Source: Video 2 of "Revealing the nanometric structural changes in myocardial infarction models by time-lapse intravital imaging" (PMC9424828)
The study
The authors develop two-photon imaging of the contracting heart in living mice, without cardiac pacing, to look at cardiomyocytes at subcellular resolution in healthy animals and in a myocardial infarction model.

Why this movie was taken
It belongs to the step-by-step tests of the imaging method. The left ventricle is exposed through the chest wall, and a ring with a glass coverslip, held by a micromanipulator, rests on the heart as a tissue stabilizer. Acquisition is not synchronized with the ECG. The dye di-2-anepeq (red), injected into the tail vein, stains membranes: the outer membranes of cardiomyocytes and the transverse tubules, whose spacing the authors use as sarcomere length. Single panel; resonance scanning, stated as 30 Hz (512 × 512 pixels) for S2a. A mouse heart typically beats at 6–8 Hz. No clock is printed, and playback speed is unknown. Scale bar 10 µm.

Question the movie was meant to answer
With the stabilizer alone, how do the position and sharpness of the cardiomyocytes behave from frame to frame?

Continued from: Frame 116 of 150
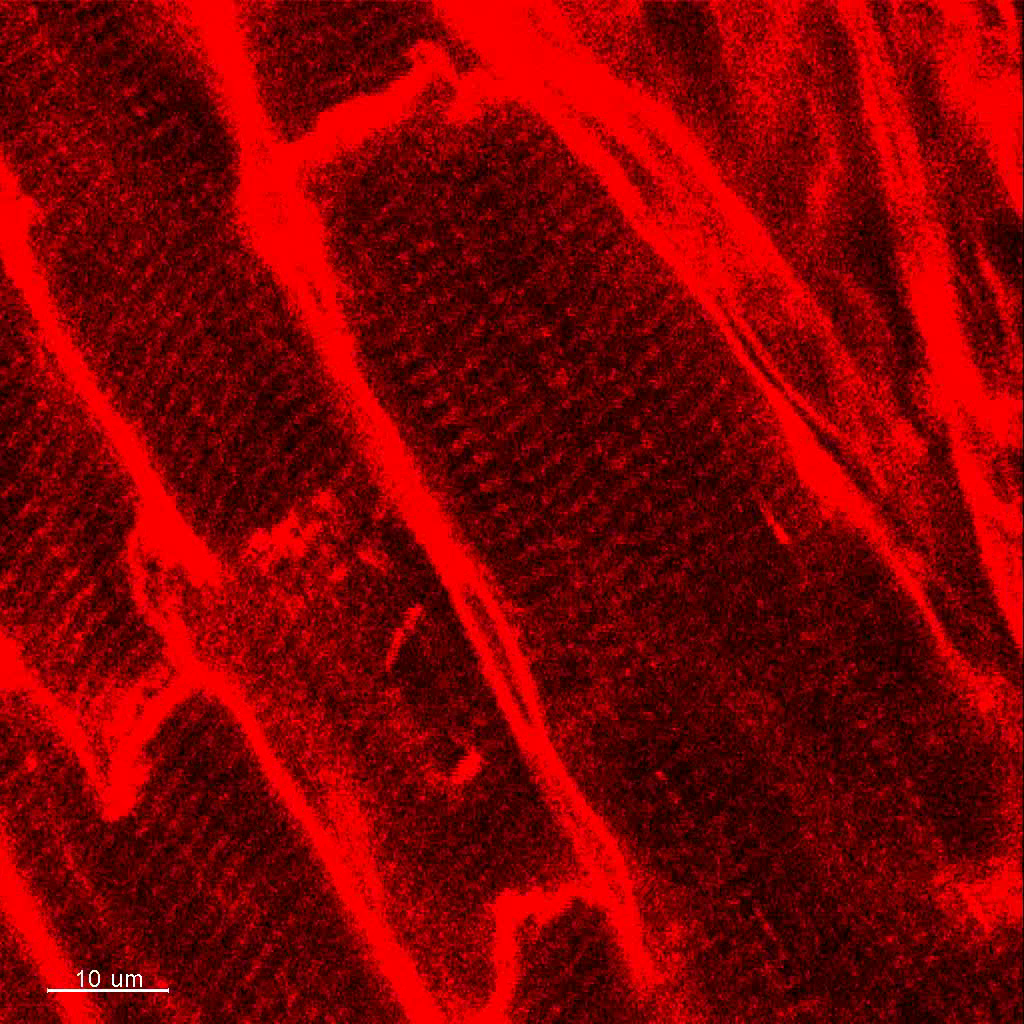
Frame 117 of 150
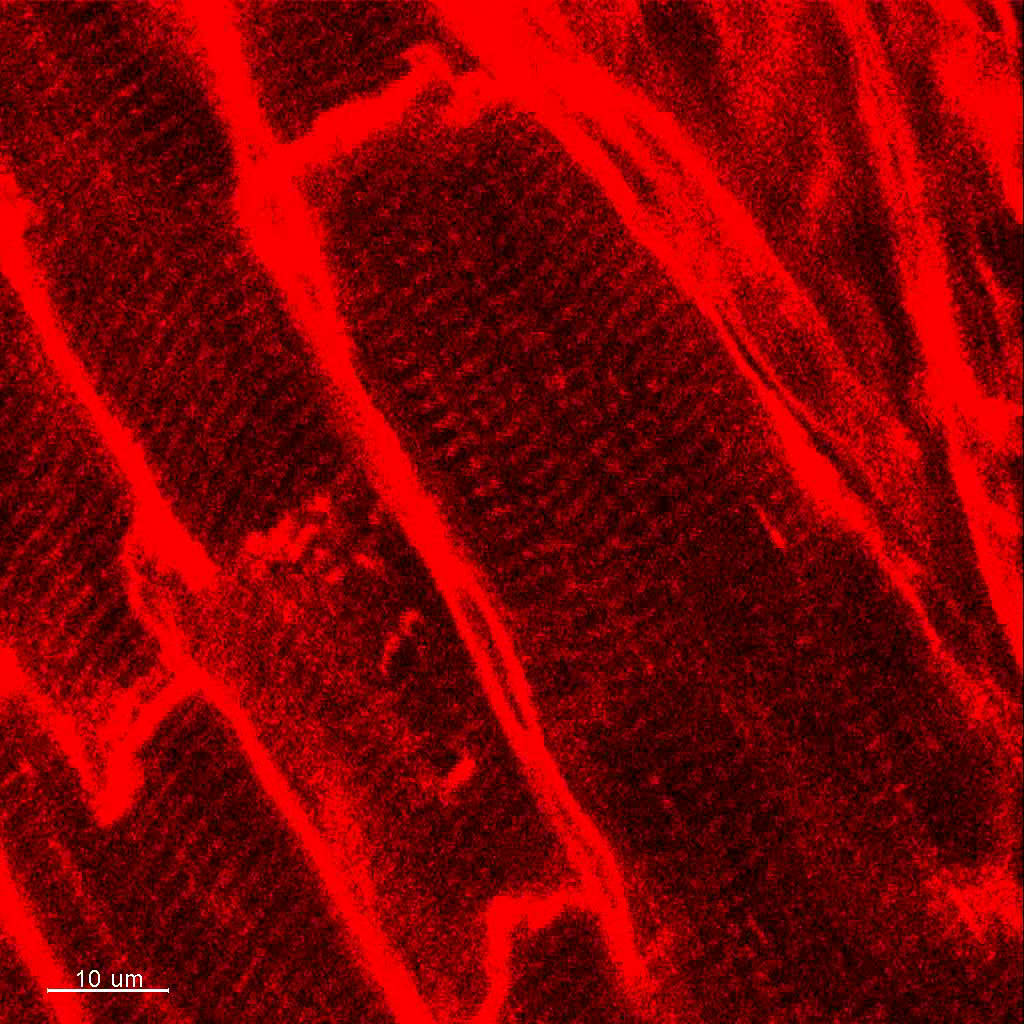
The cardiomyocytes finish their recoil with a last small drift across the fibres, away from the central fibre's side, and no shortening is evident. The far disc and tapered junction move slightly under 1 µm, while the neighbouring cell's bright spot and the upper disc move about 0.5 µm or less. Tubule spacing looks unchanged by eye. The push therefore has a tail beyond the three frames I gave it, perhaps because the wall relaxes viscoelastically or drags against the coverslip.

T-tubules sharpen together in the central fibre, the upper neighbour and the cell beyond it. Improvement in several cells at once fits slower motion during the scan, or a flatter approach to the focal plane, better than tubule remodelling. The neighbour's ragged band now breaks into short, separate membrane pieces. That could be the folded face of an obliquely cut intercalated disc, but grazed surface membrane remains possible. Its thread looks more beaded, perhaps as a lengthwise tubule partly leaves focus.

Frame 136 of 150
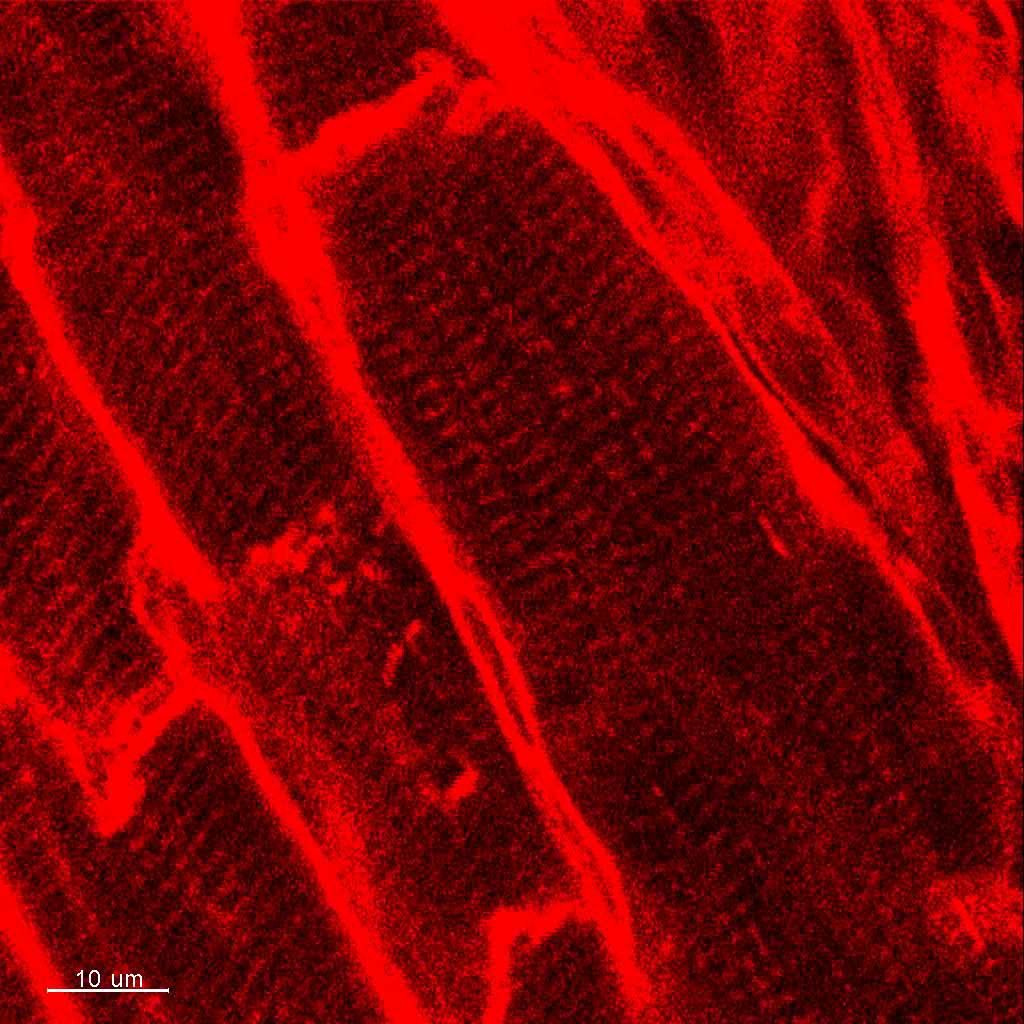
The wall relaxes slowly after the push, and the cardiomyocytes stay near resting length. By about frame 130 the neighbouring cell's bright spot has crept roughly 0.8 µm along the fibre axis toward the far disc. The tapered junction, far disc and central fibre's flank thread shift about as much, the upper disc somewhat less, with little further change to frame 136. The two discs therefore do not converge, and no local shortening appears. Viscoelastic settling under the coverslip probably explains this creep better than sarcomere activity.

No push or slide occurs in this interval, including near frame 127, 13 frames after the last peak. A 13-frame driver, if real, misses another cycle. The interval would span four or five beats at true 30 Hz, yet no beat-like motion or change in tubule spacing shows. Since cells here could shorten during the earlier wave, irregular or absent activation seems likelier than restraint alone, unless the true frame rate differs.

T-tubules soften in the upper neighbour, while the central fibre's stripes persist less crisply, probably through a slight depth change. The ragged band keeps its form and place within the tissue, as a fixed membrane structure should.

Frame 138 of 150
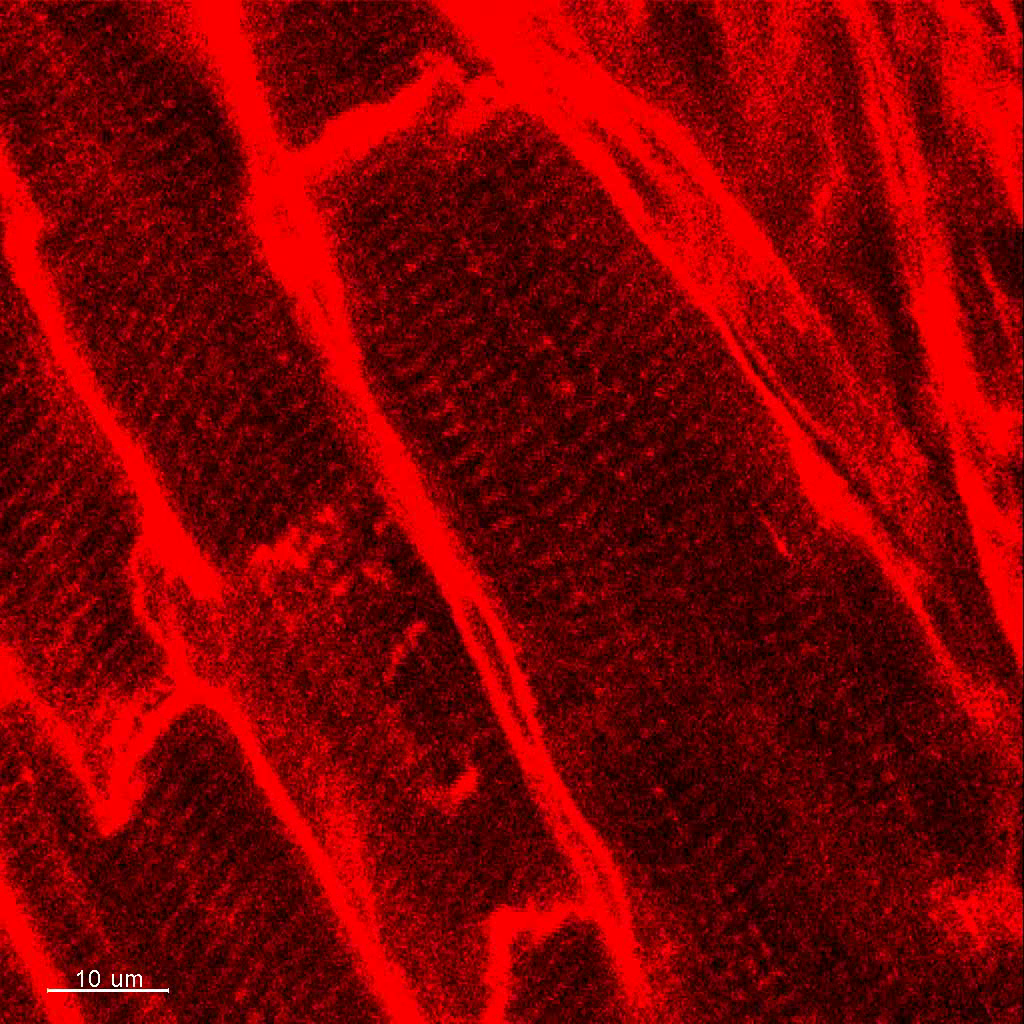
The cardiomyocytes rest at nearly constant length, and the slow creep has essentially stopped. The neighbouring cell's bright spot, the far disc and the tapered junction hold within about 0.3 µm, and the upper disc shifts by no more than about 0.5 µm. Tubule spacing looks unchanged by eye, so neither shortening nor a new sideways push is evident. At true 30 Hz these two steps cover only half a beat, so this calm alone cannot separate a quiet phase from restraint by the coverslip.

T-tubules remain visible in several cells, but the central fibre's stripes lose some contrast between frames 137 and 138, and its flank thread looks thinner. That is probably a submicrometre depth or tilt change, or scan noise; tubules would not remodel this fast.

If a 13-frame driver with missed pushes exists, frame 140 is its next chance to show one.

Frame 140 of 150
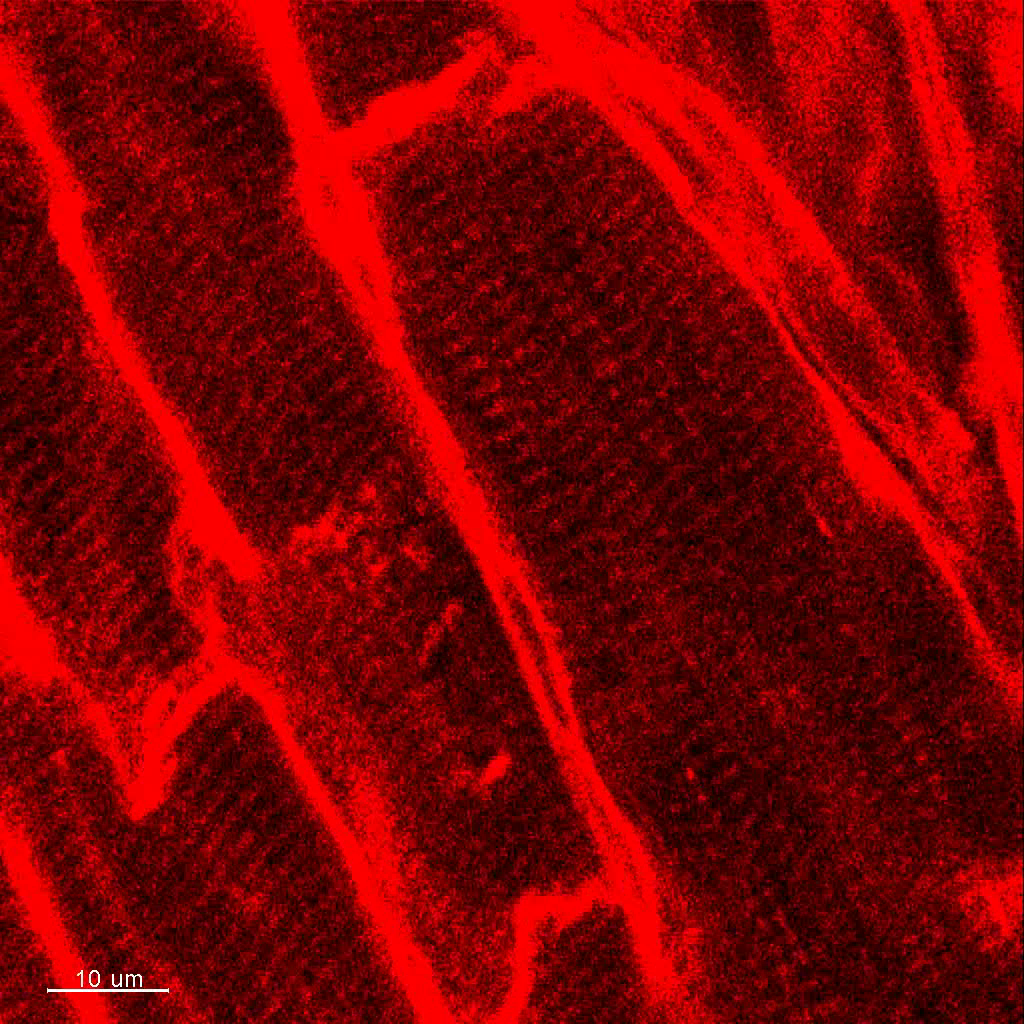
The wall is pushed sideways again, carrying the cardiomyocytes across their own axis toward the central fibre's side without visible shortening. The upper disc starts at frame 139, moving about 1.6 µm while the far disc and the neighbouring cell's bright spot barely shift. By frame 140 the upper disc is about 4 µm out, and the far disc, spot and tapered junction are about 2.5–3 µm out. The discs do not draw together and tubule spacing does not change, so the difference of 1–1.5 µm is lateral and, as in earlier pushes, has the gradient expected from scan timing.

T-tubules remain readable in much of the central fibre, while the upper neighbour's stripes, distinct at frame 139, blur at frame 140, probably through motion or a depth change.

The push arrives when a 13-frame driver predicted. Pushes near frames 49, 75, 114 and 140 are about 26, 39 and 26 frames apart, and the slide near frame 89 falls between them on the same 13-frame grid. Skipped cycles remain unexplained, and breathing, perhaps sampled with heartbeat phase, is still a guess.

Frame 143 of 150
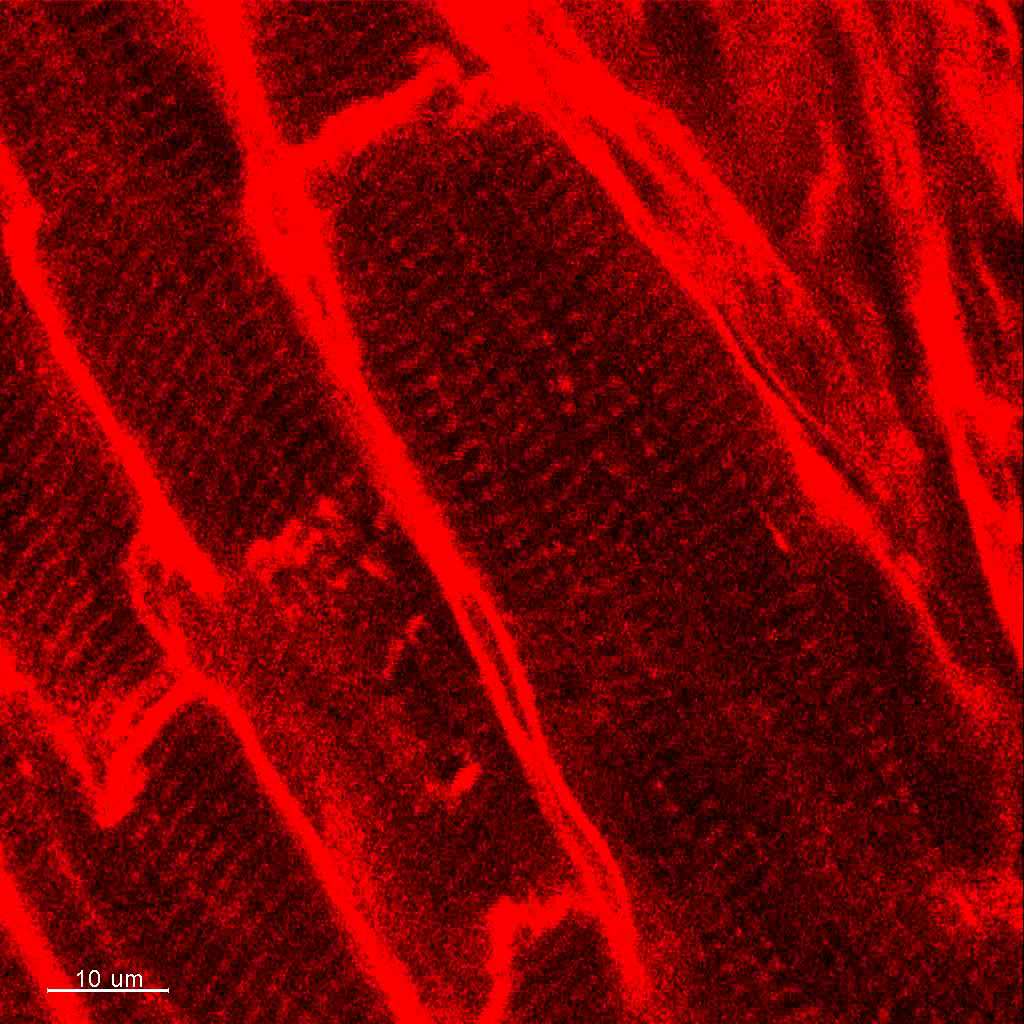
The wall recoils from the sideways push, carrying the cardiomyocytes back at nearly constant length. The upper disc is already about 2 µm back at frame 141, while the far disc, the neighbouring cell's bright spot and the tapered junction are still moving outward by about 1 µm. All return by frame 142, then slow to less than 1 µm at frame 143. Along the fibre axis the discs keep their separation and tubule spacing looks unchanged by eye, so elastic recoil with a slow viscous tail fits better than sarcomere relaxation.

The ends briefly moving in opposite directions need not mean shear. A single pulse, scanned from far disc toward upper disc, would put the two peaks in successive frames, which now seems the simpler reading.

T-tubules return in the upper neighbour and sharpen in the central fibre as motion slows. The flank thread and border gap become clearer again, as after earlier pushes, so a small depth change probably contributes.

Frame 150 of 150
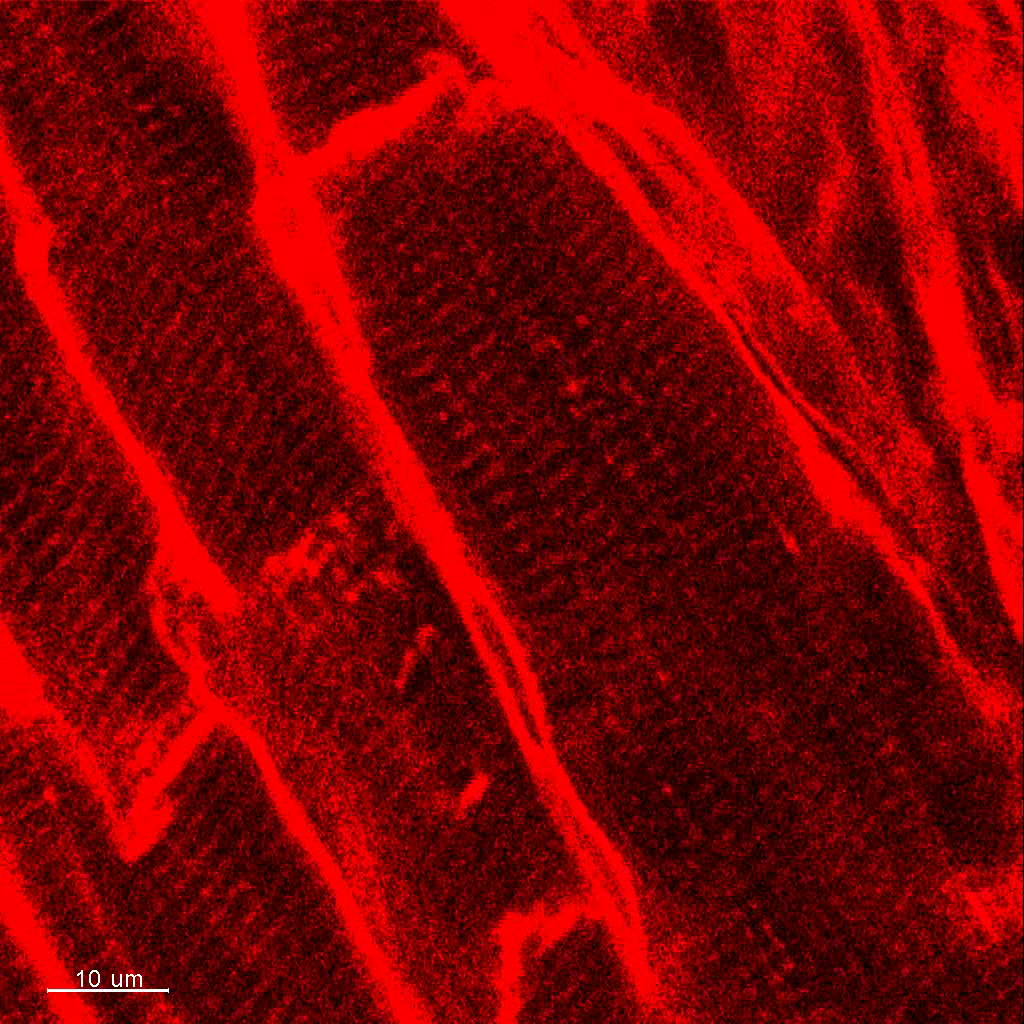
The cell beyond the tapered junction, and the outer cell joined to it there, are drawn lengthwise toward the far-disc end, while the other cardiomyocytes mostly follow passively. The junction moves about 3 µm, some two-thirds of it by frame 147, and tissue farther along that fibre moves up to about 3.7 µm. Displacement falls to 1–2 µm in the neighbouring cell, about 1 µm or less in the central fibre and 0.5 µm beyond it. Tubules at the pulled end of the cell past the junction spread from about 2.0 to 2.2 µm, so it is being stretched there rather than shortening. The pattern repeats the pull on the neighbour's far end at frames 26–32, and again a contraction just outside the field is the likeliest cause. Slow slip between fibres after the push could add to it.

The two followed discs hold their separation. The ragged band fragments and the spot loses its faint tail, so depth has probably changed.

T-tubules remain readable in the central fibre's upper part but soften in its far half. Overall, the stabilizer preserves outlines and often tubule detail, yet permits micrometre drift and brief 3–4 µm pushes. The movie ends before showing whether a contraction wave follows this pull, as one did before, or whether frame 153 brings another push.

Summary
Left-ventricular cardiomyocytes, joined end to end at intercalated discs, normally shorten together as action potentials travel along T-tubules and trigger calcium release. Di-2-anepeq resolves tubules about 2.1 µm apart at rest here. No regular beat appears, but one contraction wave does. At frames 26–37 the neighbouring cell's far end was pulled about 4 µm and stretched, then released. From frame 44 that cell shortened locally by about 20%, to 1.6–1.7 µm, beginning at its far disc. The shortened zone crossed some 60 µm to the upper end by frame 56, about 5 µm per frame, nominally 160 µm/s. The outer cell contracted at frames 53–57. The central fibre did not shorten. A second local pull began beside the tapered junction at frames 143–150. The whole wall also moved passively: slides of about 1.5–3 µm near frames 11, 24 and 89, and sideways pushes of 3–5 µm near 49, 75, 114 and 140, each recoiling within a few frames. By frame 150 the two followed discs lay 6–7 µm from their starting places yet still about 66 µm apart.

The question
Partly answered. With the stabilizer alone, cardiomyocytes mostly hold position to within about 0.2 µm from frame to frame between events (60–73, 78–87, 91–112, 117–138), but drift several micrometres overall and jump 3–5 µm within one to two frames at each push. Outer membranes stay readable throughout. T-tubule sharpness is less stable: stripes blur during pushes and where the wave passes, and sharpen as motion slows. Late stripes in the upper neighbour run more obliquely, with apparent spacing of 1.8–2.0 µm, probably because a different plane is cut. The study's unstabilized recording, at lower magnification with a printed 30 Hz clock, changes strongly every frame with a rhythm near 7 Hz; nothing comparable appears here. Timing remains uncertain without a clock or ECG, and depth was not measured.

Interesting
1. The contraction moves too slowly for an action potential and leaves the central fibre relaxed, so it probably reflects a calcium wave. I am fairly sure of the travelling shortening, less of calcium as its cause, which is not recorded. Calcium waves in injured perfused rat hearts travel at 118–186 µm/s and stay within single myocytes (PMC9842683). Injury or calcium overload near the imaging site is a guess. Calcium imaging with the same membrane dye would test it.

2. No beat-by-beat shortening appears, although 150 frames at true 30 Hz should contain 30–40 beats. The coverslip did not prevent the wave's 20% shortening, so restraint alone is a poor explanation. Across the field, the pushes lag by almost one frame from the upper disc to the far disc, as continuous line scanning predicts, so one-frame-per-beat sampling is unlikely. Cells that are not activated regularly, a slowed or arrested heart, or a different true frame rate remain possible. ECG and raw scan timestamps would separate these.

3. Slides and pushes fall near multiples of 13 frames, often 26 apart, with nothing at frames 37, 62, 101 or 127. The unstabilized recording also has a slower rhythm near 1.2 Hz, about 26 frames, consistent with ventilation. Confidence is low to moderate, with seven events and skipped cycles. Recording airway pressure while changing the ventilator rate would test it.

